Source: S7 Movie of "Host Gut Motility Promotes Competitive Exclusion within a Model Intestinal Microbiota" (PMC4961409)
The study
The authors raise zebrafish larvae germ-free, colonise them with one or two fluorescently marked bacterial species native to the zebrafish gut (Aeromonas veronii and a Vibrio), and use light sheet microscopy, plating and modelling to ask what shapes the bacterial populations in the living intestine.

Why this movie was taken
It is part of the basic description of each species alone in the gut, on a time scale of seconds to minutes. The larva is 6 days post-fertilisation and was inoculated at 4 days with Aeromonas only, which constitutively express the red fluorescent protein dTomato (shown in grey; bright signal reports bacteria). The authors note that intestinal mucus can also give an autofluorescent grey haze. Larvae were mounted in agar with tricaine anaesthetic. The movie is one panel, a single optical plane in the midgut, at about 1 frame per second for about 5 min; the clock is in minutes. Scale bar 50 µm. The caption does not state which side is anterior.

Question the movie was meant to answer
How are Aeromonas arranged in the midgut, and how, if at all, do their arrangement and position change over several minutes in a gut that can contract?

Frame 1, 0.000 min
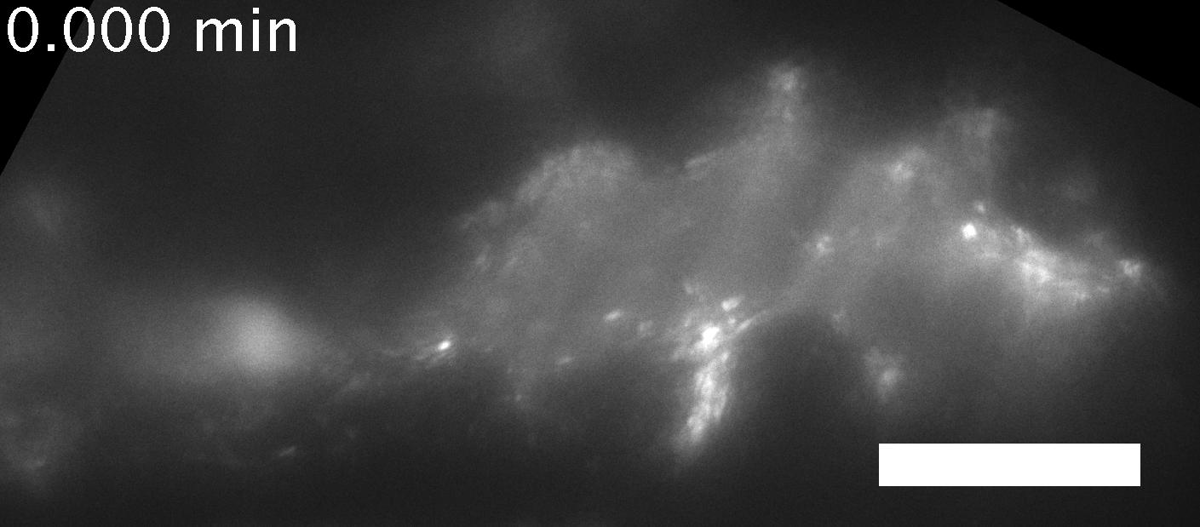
The larval midgut is a tube of folded epithelium, lined with mucus and wrapped in muscle driven by enteric neurons. Its contractions mix the contents and push them along. By 6 days post-fertilisation such contractions are normally established, although tricaine may dampen them. Two days after inoculation, the only bacteria here should be *Aeromonas*, so each dTomato-bright body is a bacterium or a group of them. A resident population has to grow and hold its place against this flow. Filming one plane every second tests whether the cells swim independently, stick together or to the wall, or are carried by the gut.

At the start, *Aeromonas* are unevenly distributed and mostly grouped. One dense cluster, about 25 µm long, extends out from the edge of the hazy lumen, probably into a crevice between epithelial folds, and another lies along the far end of the lumen. Only a few rod-sized bodies, a few micrometres long, appear separate in the close-up. The haze filling the lobed space between them probably combines mucus autofluorescence with out-of-focus bacteria, so it cannot be read as cell density. Tight packing suggests cohesion or trapping in mucus, but a single frame cannot separate these or show which cells are motile.

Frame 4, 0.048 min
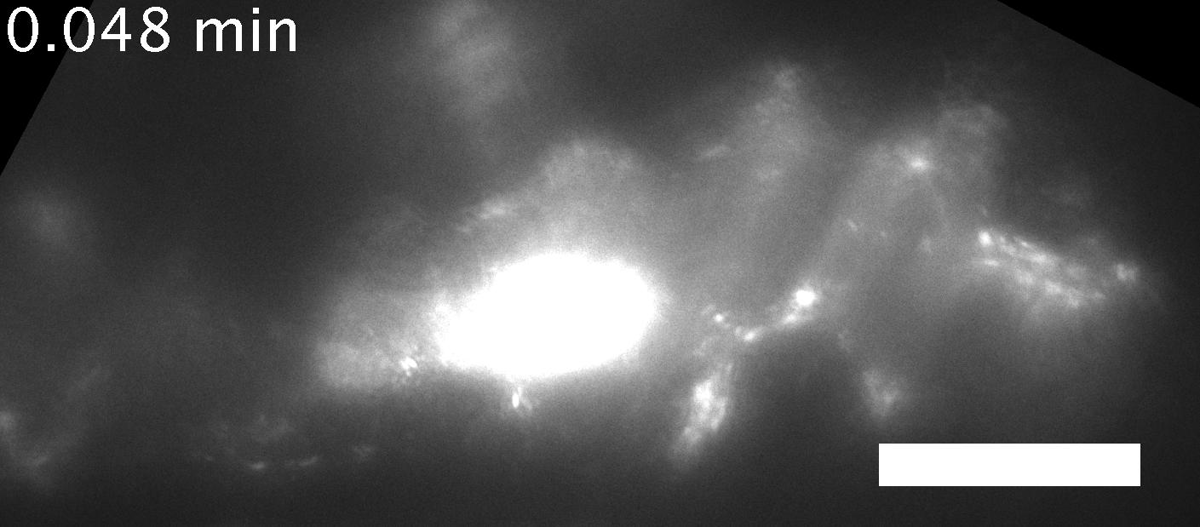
A dense *Aeromonas* aggregate is swept bodily into the wider midgut lumen, probably by a gut contraction. In about 3 s it travels roughly 55 µm from the narrow neighbouring segment, slowing as it enters. Bacteria cannot divide in that time, so its expansion to a saturated core about 40 µm long must come mostly from more of it entering the imaged plane. The earlier note missed it: the blurred glow in the narrow segment was probably this mass out of focus.

Such a large mass moving as one body fits transport by luminal flow or wall movement better than the swimming of individual cells, and shows that its cells cohere, perhaps in shared mucus. Near the crevice, a small bright group shifts along the fold edge in the same direction, while the cells deeper inside stay put, as does most of the far cluster. Folds therefore probably shelter bacteria from flow. Without a known anterior side, this could be forward or backward transport.

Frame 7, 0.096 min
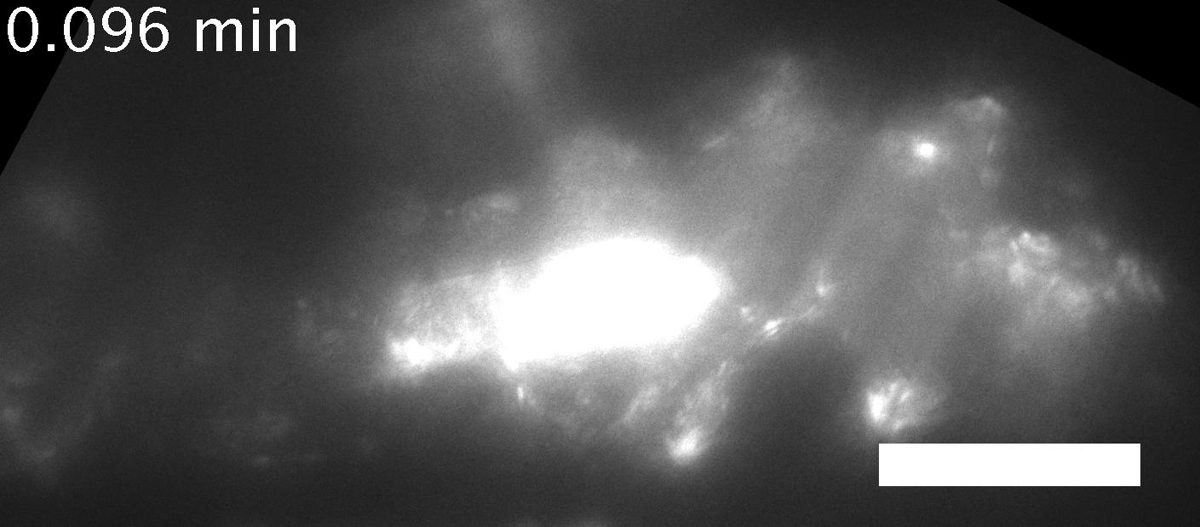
The dense *Aeromonas* aggregate comes to rest in the wider midgut lumen, as though the push that carried it in is spent. Its leading edge advances about 8 µm in the first second, roughly 4 µm in the next, then hardly at all, and its fainter trailing part follows by a similar distance, so the mass stays together. A small bright group of bacteria just beneath it, against the wall, barely moves. The aggregate therefore slides past the lining here, which favours luminal flow over being carried by the wall.

The crevice populations are less still than the last note suggested. Signal shifts toward the tip of the near crevice, faint streaks appear beside it, the crevice across the fold brightens, and the far cluster looks looser. Folds flexing through the imaged plane, or bacteria rearranging with flow and mucus, could explain this; growth could not in 3 s. Even so, these groups stay roughly in place, consistent with partial shelter.

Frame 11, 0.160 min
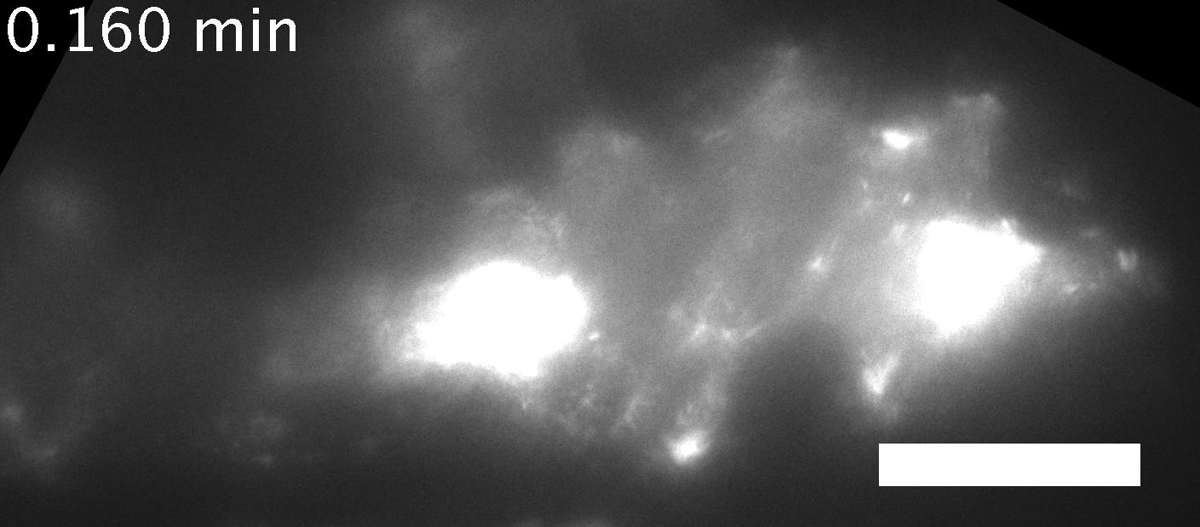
The gut contents reverse direction. The *Aeromonas* aggregate only paused in the last note: it hardly moves for about 2 s, then backs toward the narrow segment by roughly 10 µm and then 14 µm in successive seconds. In the same second that the retreat begins, a second dense mass appears at the far end of the lumen, and a second later its saturated core is about 24 µm across. That is far too fast for growth, so it was probably pushed into the imaged plane from deeper or from the adjoining segment.

The shared onset suggests one contraction or relaxation driving back-and-forth flow, although a single plane cannot show where it began. The small group beneath the aggregate dims but keeps its place to within about 2 µm while the aggregate backs away, so it is probably held against the wall. The cells deep in the near crevice stay put as well, further evidence that the aggregate slips past a sheltered lining. Nearer the new mass, another bright group shifts about 5 µm toward the narrow segment and the crevice population is reshaped, so shelter there is only partial.

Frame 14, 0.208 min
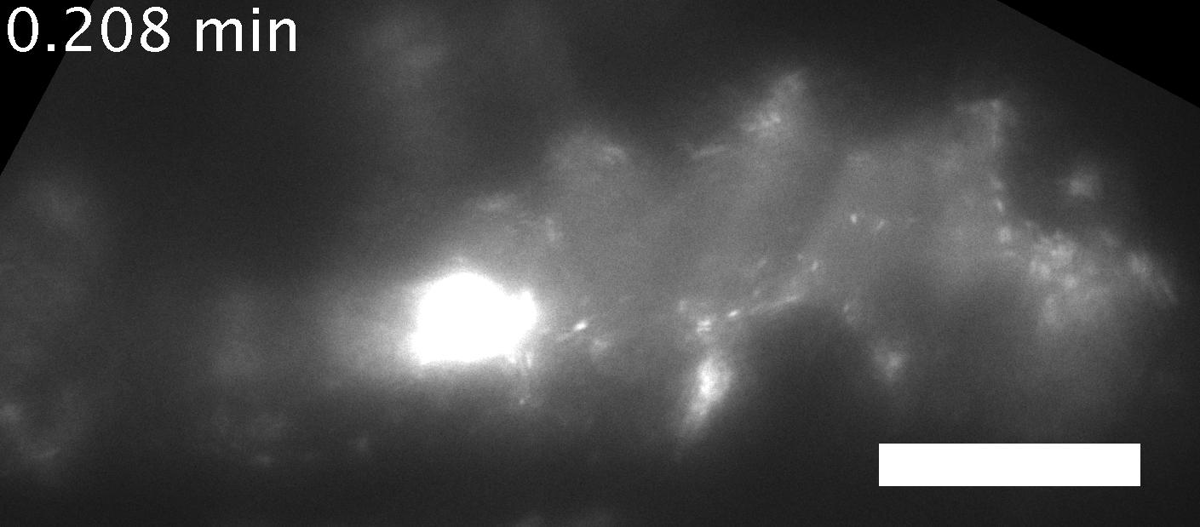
The gut wall squeezes this stretch of lumen and its contents follow. Over about 2 s the lower epithelium rises, by roughly 20 µm at the far end of the lumen and about 5 µm at the fold crest, then starts to drop back. As it rises, the main *Aeromonas* aggregate is driven about 14 µm and then 12 µm farther toward the narrow segment; as it drops, the aggregate rebounds roughly 20 µm. The aggregate dims and shrinks on the way out and brightens on its return. Neither death nor growth could do this in 3 s, so it is probably dipping out of the imaged plane.

The second mass empties from view within about 2 s as the wall rises beneath it, leaving a loose, grainy group of bacteria at the far end. It does not return with the rebound, so it was probably displaced in depth or beyond the far end. One squeeze could still drive both masses, since wall, aggregate and second mass all move within the same 3 s. Muscle is not imaged, so its contraction is inferred from the wall.

The near-crevice bacteria now move too: their bright group rises about 17 µm toward the lumen and then sinks back about 6 µm. It goes up and down with the epithelium, so flexing of the fold, more than flow, probably carries it.

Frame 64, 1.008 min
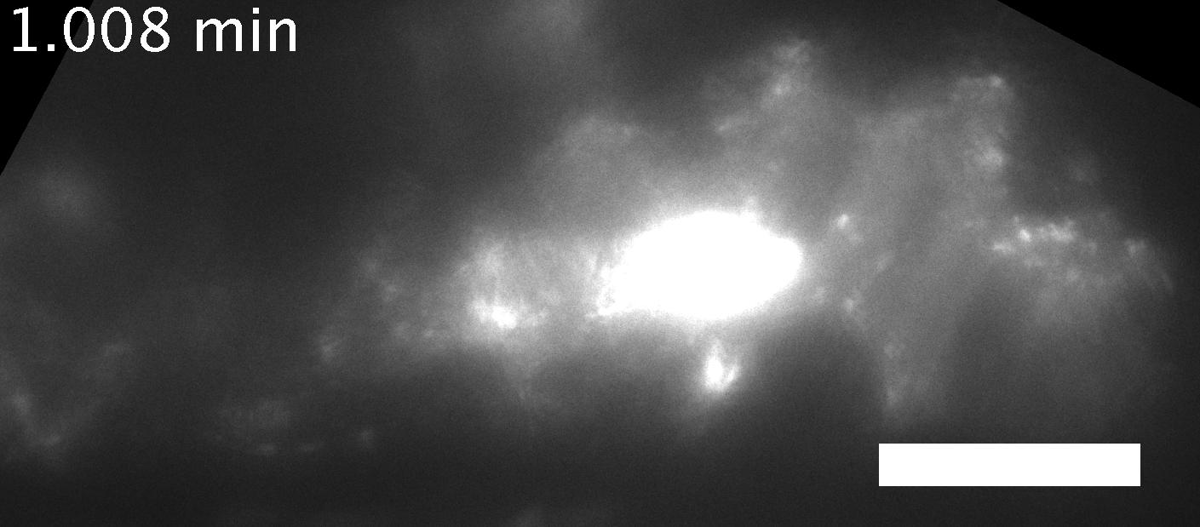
The gut has settled into a rhythm. The lower wall rises again at 0.40, 0.61, 0.80 and 1.01 min, about 12 s apart like the squeeze at 0.19 min, and each time the near-crevice *Aeromonas* group is lifted about 8–11 µm and dropped. Evenly spaced, repeated wall movement fits recurring muscle contraction better than chance flow. The narrowing at the far end weakens from one squeeze to the next.

The dense aggregate falls back at each squeeze, but less each time: its leading edge retreats about 43 µm at 0.40 min and only about 4 µm at 1.01 min. It now rocks about a position deeper in the wider lumen, its centre about 44 µm from where it was 48 s earlier. Much of that recovers the retreat described earlier, so it does not establish steady transport. The saturated core is longer, about 39 versus 24 µm, probably because more of it lies in plane; growth is too slow.

A grainy train of bacteria now trails toward the narrow segment and swings in step with the aggregate, whereas a small group just ahead moves roughly half as far, perhaps because shared mucus couples aggregate and train. The far cluster largely keeps its place. The near-crevice group sharpens and blurs as the wall lifts it but remains, so repeated squeezing has not flushed it out.

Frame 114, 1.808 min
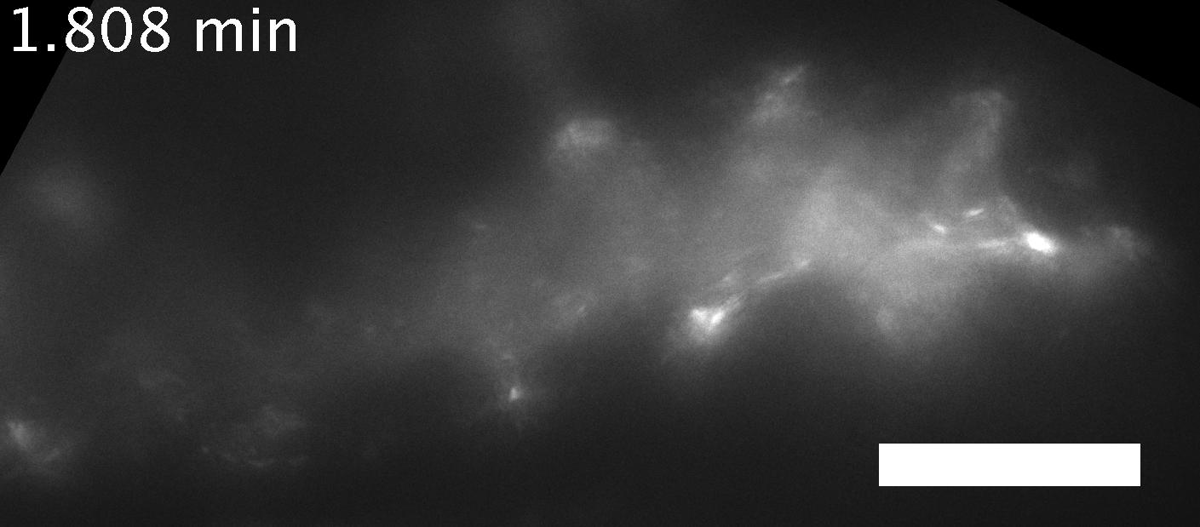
The gut wall keeps squeezing about every 12 s and now does so more deeply, and the dense *Aeromonas* masses have left the imaged plane. Squeezes peak at about 1.20, 1.39, 1.60 and 1.81 min. In the last two the lower epithelium and the near-crevice group rise by 20 µm or more, and the far end of the lumen narrows first, the entrance to the narrow segment 2–4 s later. The contraction therefore probably travels toward the narrow segment.

Before each squeeze, bright material enters from the far end. At 1.55–1.58 min this second mass is swept about 38 µm to mid-lumen in 2 s, while the first aggregate backs into the narrow segment and disappears. The mass is flattened between the walls and gone by 1.60 min. In the next cycle material shows briefly in the narrow segment and fades; then a mass from the far side fills the lumen, its core about 43 µm long, flattens and is gone within about 2 s. The masses were probably pushed aside in depth or into neighbouring segments; lysis or expulsion from the fish is not shown.

While the lumen is open between these squeezes, many rod-sized bacteria appear separately, some in a row about 15 µm long, perhaps strung on mucus. They change place every second, but flow alone could do this, so motility stays unproven. The near-crevice group stays in its recess and rides with the wall, and the far cluster is pressed into a thin line along the lining. Wall-side groups thus persist while large masses come and go.

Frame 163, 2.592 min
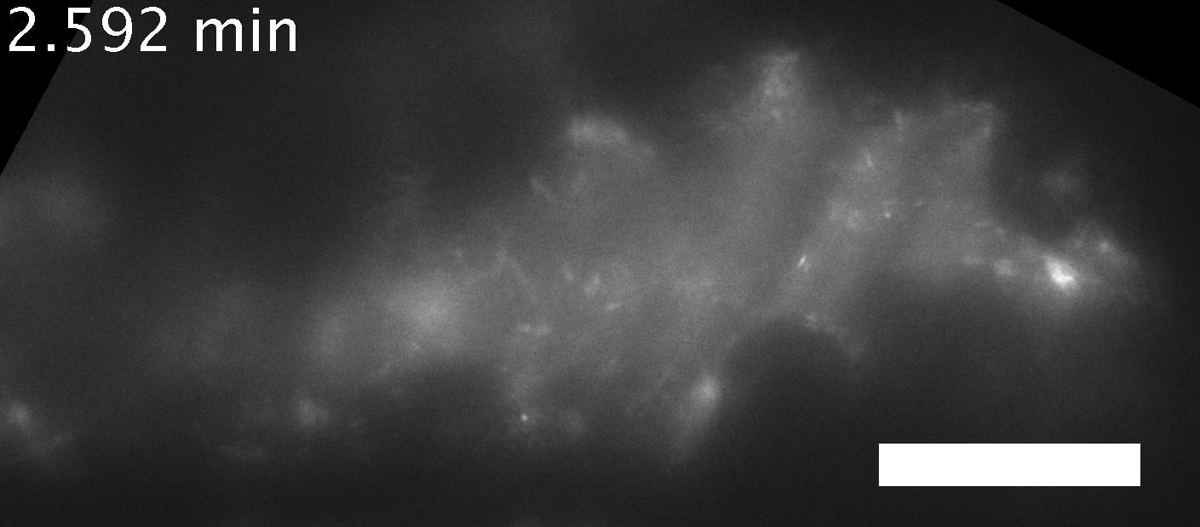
The squeezes continue about every 12 s but fade. At 2.00, 2.21, 2.42 and 2.59 min the wall lifts the near-crevice *Aeromonas* group by about 10, 5, 4 and less than 1 µm, and the last mainly narrows the far end. A dense mass fills mid-lumen once more at 1.97–1.98 min, its core up to 30 µm long, is flattened, and is gone by 2.00 min. After that no bright mass returns in this stretch. Only a diffuse glow remains where the narrow segment opens into the lumen, perhaps the out-of-focus edge of a mass. The fold crest lies about 11 µm lower than at 1.81 min, leaving the lumen open. The far cluster has loosened from a thin line into a grainy patch around a bright core, while the wall-side group rides back with its recess, supporting wall association.

Scattered rods and small clumps now occupy the open lumen. In the latest cycle the glow pushes lumenward over roughly 3–5 s, holds for about 4 s, then fades and draws back as the next weak squeeze arrives. Two bright bodies above the fold crest stay within about 1 µm for roughly 6 s, spanning that hold, before the pattern shifts. Freely swimming cells would scatter, so these are probably held in mucus and carried by gut movement. That makes flow the likelier cause of the second-to-second displacements noted earlier, although other cells may swim.

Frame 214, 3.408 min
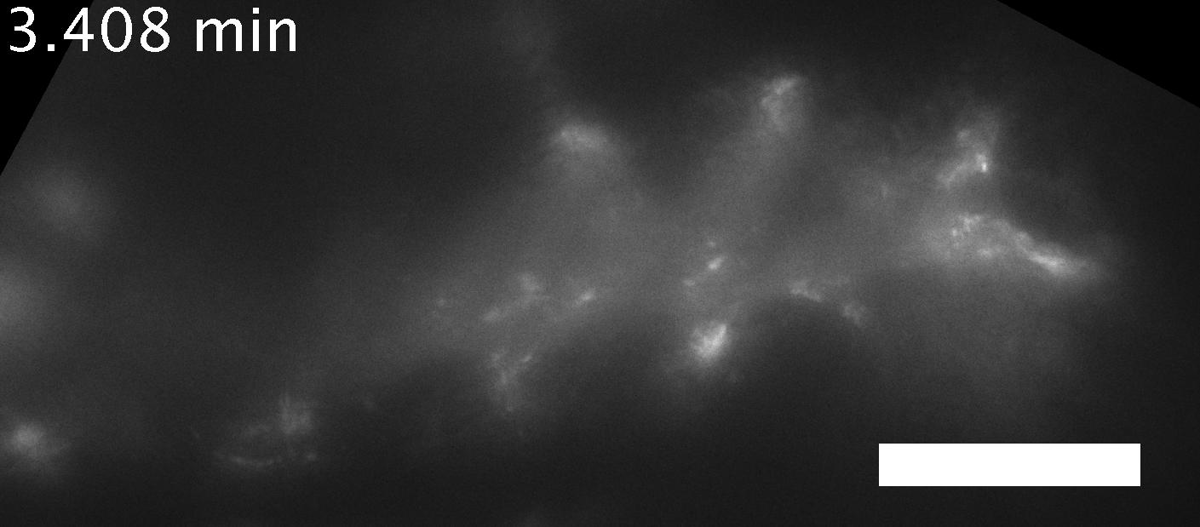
The gut wall has squeezed this stretch of lumen strongly again. The roughly 12 s rhythm did not stop in between: weak squeezes at about 3.01 and 3.20 min lift the near-crevice *Aeromonas* group by only 2–4 µm, whereas this one raises that group about 11 µm and the fold crest about 7 µm. Contraction strength, more than its timing, is what waxes and wanes. The far cluster is flattened into a line along the lining.

During the weak phase, bacterial material gathered at the entrance, and by 3.25 min it formed three bright lumps about 20 µm apart with a train of small bodies ahead. The out-of-focus mass proposed in the last note was therefore plausible. The lumps may be pieces of an aggregate broken by shear, or lobes of one mass cut by the imaged plane. They then faded from view in about 2 s, and haze gathered toward the far end before the lumen narrowed, as bright material did before earlier strong squeezes. This probably reflects contents pushed ahead of a contraction that reaches the far end first. Bacteria in the crevices and on the lining remain, so contraction again moves the luminal mass more than these sheltered groups.

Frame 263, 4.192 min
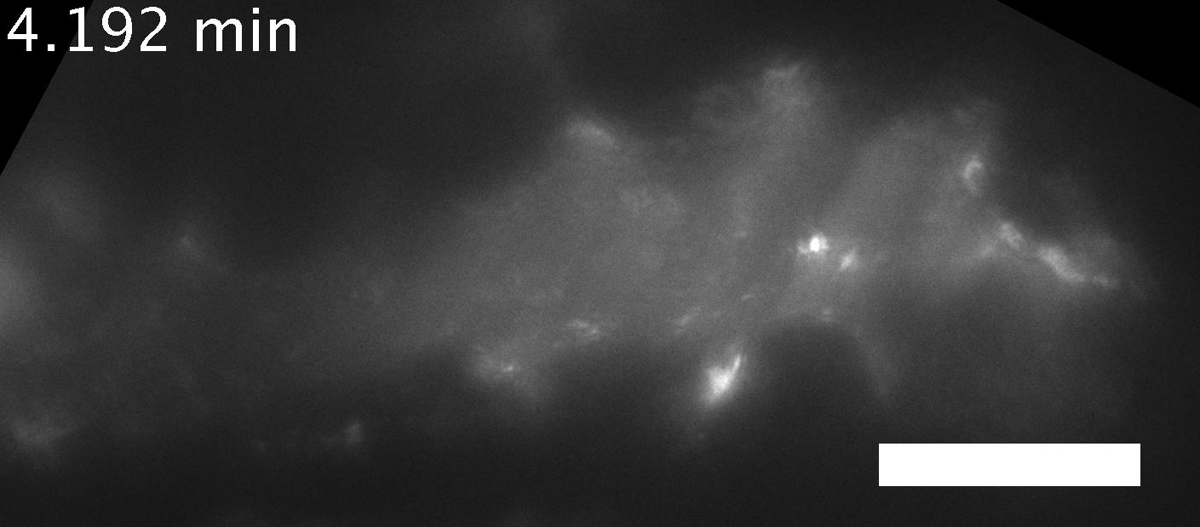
The gut passes through a bout of strong squeezes and is now easing. The wall lifts the near-crevice *Aeromonas* group about 18 µm at 3.62 min, about 10 µm at 3.79 and 3.98 min, and only about 5 µm at 4.18 min, still some 12 s apart. Dense material returns between them. A compact mass enters from the narrow segment at 3.47 min, reaches a core about 26 µm long at 3.50 min, and backs out by 3.58 min as haze builds at the far end ahead of the deepest squeeze. Another, about 26 µm long, fills mid-lumen from the far side at 3.74–3.76 min and is gone a second later. Luminal masses thus reach this stretch from both ends, and contraction clears them from the plane.

Reopening is abrupt: after the squeeze at 3.98 min the group rode down about 9 µm within 2 s, then stayed within a few micrometres until the next one. Even haze, mucus plus out-of-focus bacteria, now fills the reopened lumen. Between squeezes a small clump entered from the narrow segment, moved roughly 14 µm lumenward in 2 s, fell back about 11 µm in the next second, then faded. Bacteria above the fold crest drifted 5–6 µm and reversed in step, while thin streaks on the crest barely moved. This shared reversal fits flow rather than swimming. A smooth glow about 27 µm across also backed into the narrow segment, possibly a dense mass out of focus.

Crevice groups are dimmer but still present, and the far cluster is a beaded line, so bacteria near the lining persist through repeated contractions.

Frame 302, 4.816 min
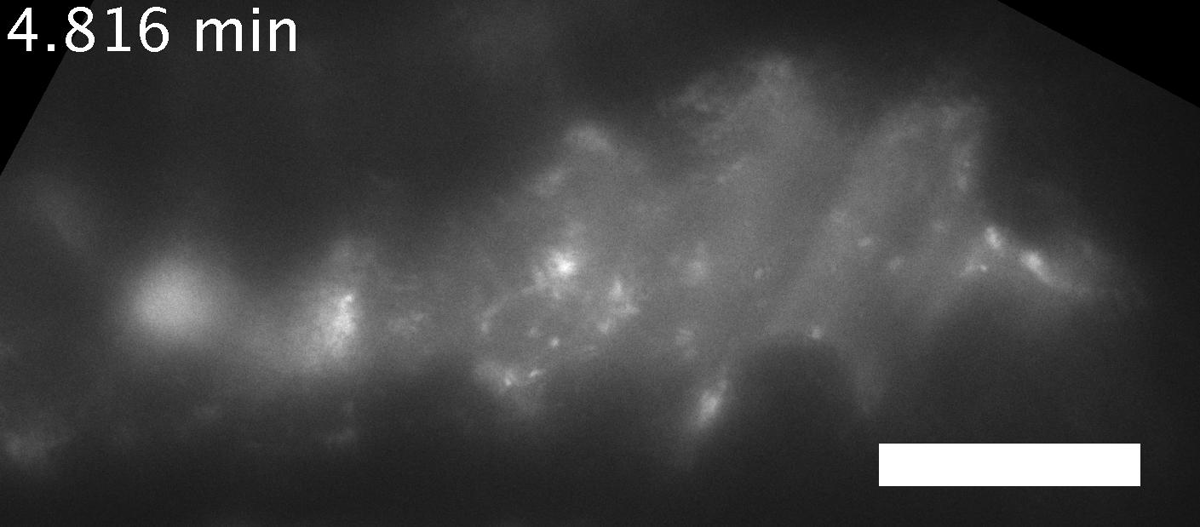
The gut has returned to weak squeezes, still about 12 s apart: the wall lifts the near-crevice *Aeromonas* group only 3–5 µm at 4.38, 4.56 and 4.75 min, and the lumen stays open. Bacterial material collects at its entrance meanwhile, as it did in the previous weak phase. The smooth glow that had backed into the narrow segment returned within about 3 s and has stayed, and is now about 33 µm nearer the lumen than at 4.19 min. It rocks only 2–3 µm for most of the final 12 s, then advances about 4 µm in the last 1–2 s. Over the same moments a faint grainy patch ahead of it brightens into a dense clump about 15 µm tall, and the train beyond regroups into a loose ring about 30 µm across. Growth could not do this, so a pulse of flow following the latest weak squeeze probably shifted the material lumenward and into the imaged plane.

The glow's return supports its being a dense aggregate out of focus, though it could be a different mass from the earlier ones. The ring may outline a mucus-bound lump.

The wall-side group, dimmer and about 5 µm lower, remains in its recess, and the far cluster still lines the epithelium. After nearly 5 min of contractions, these groups persist while luminal masses come and go. Some free rods may swim, but 1 s sampling cannot separate that from flow.

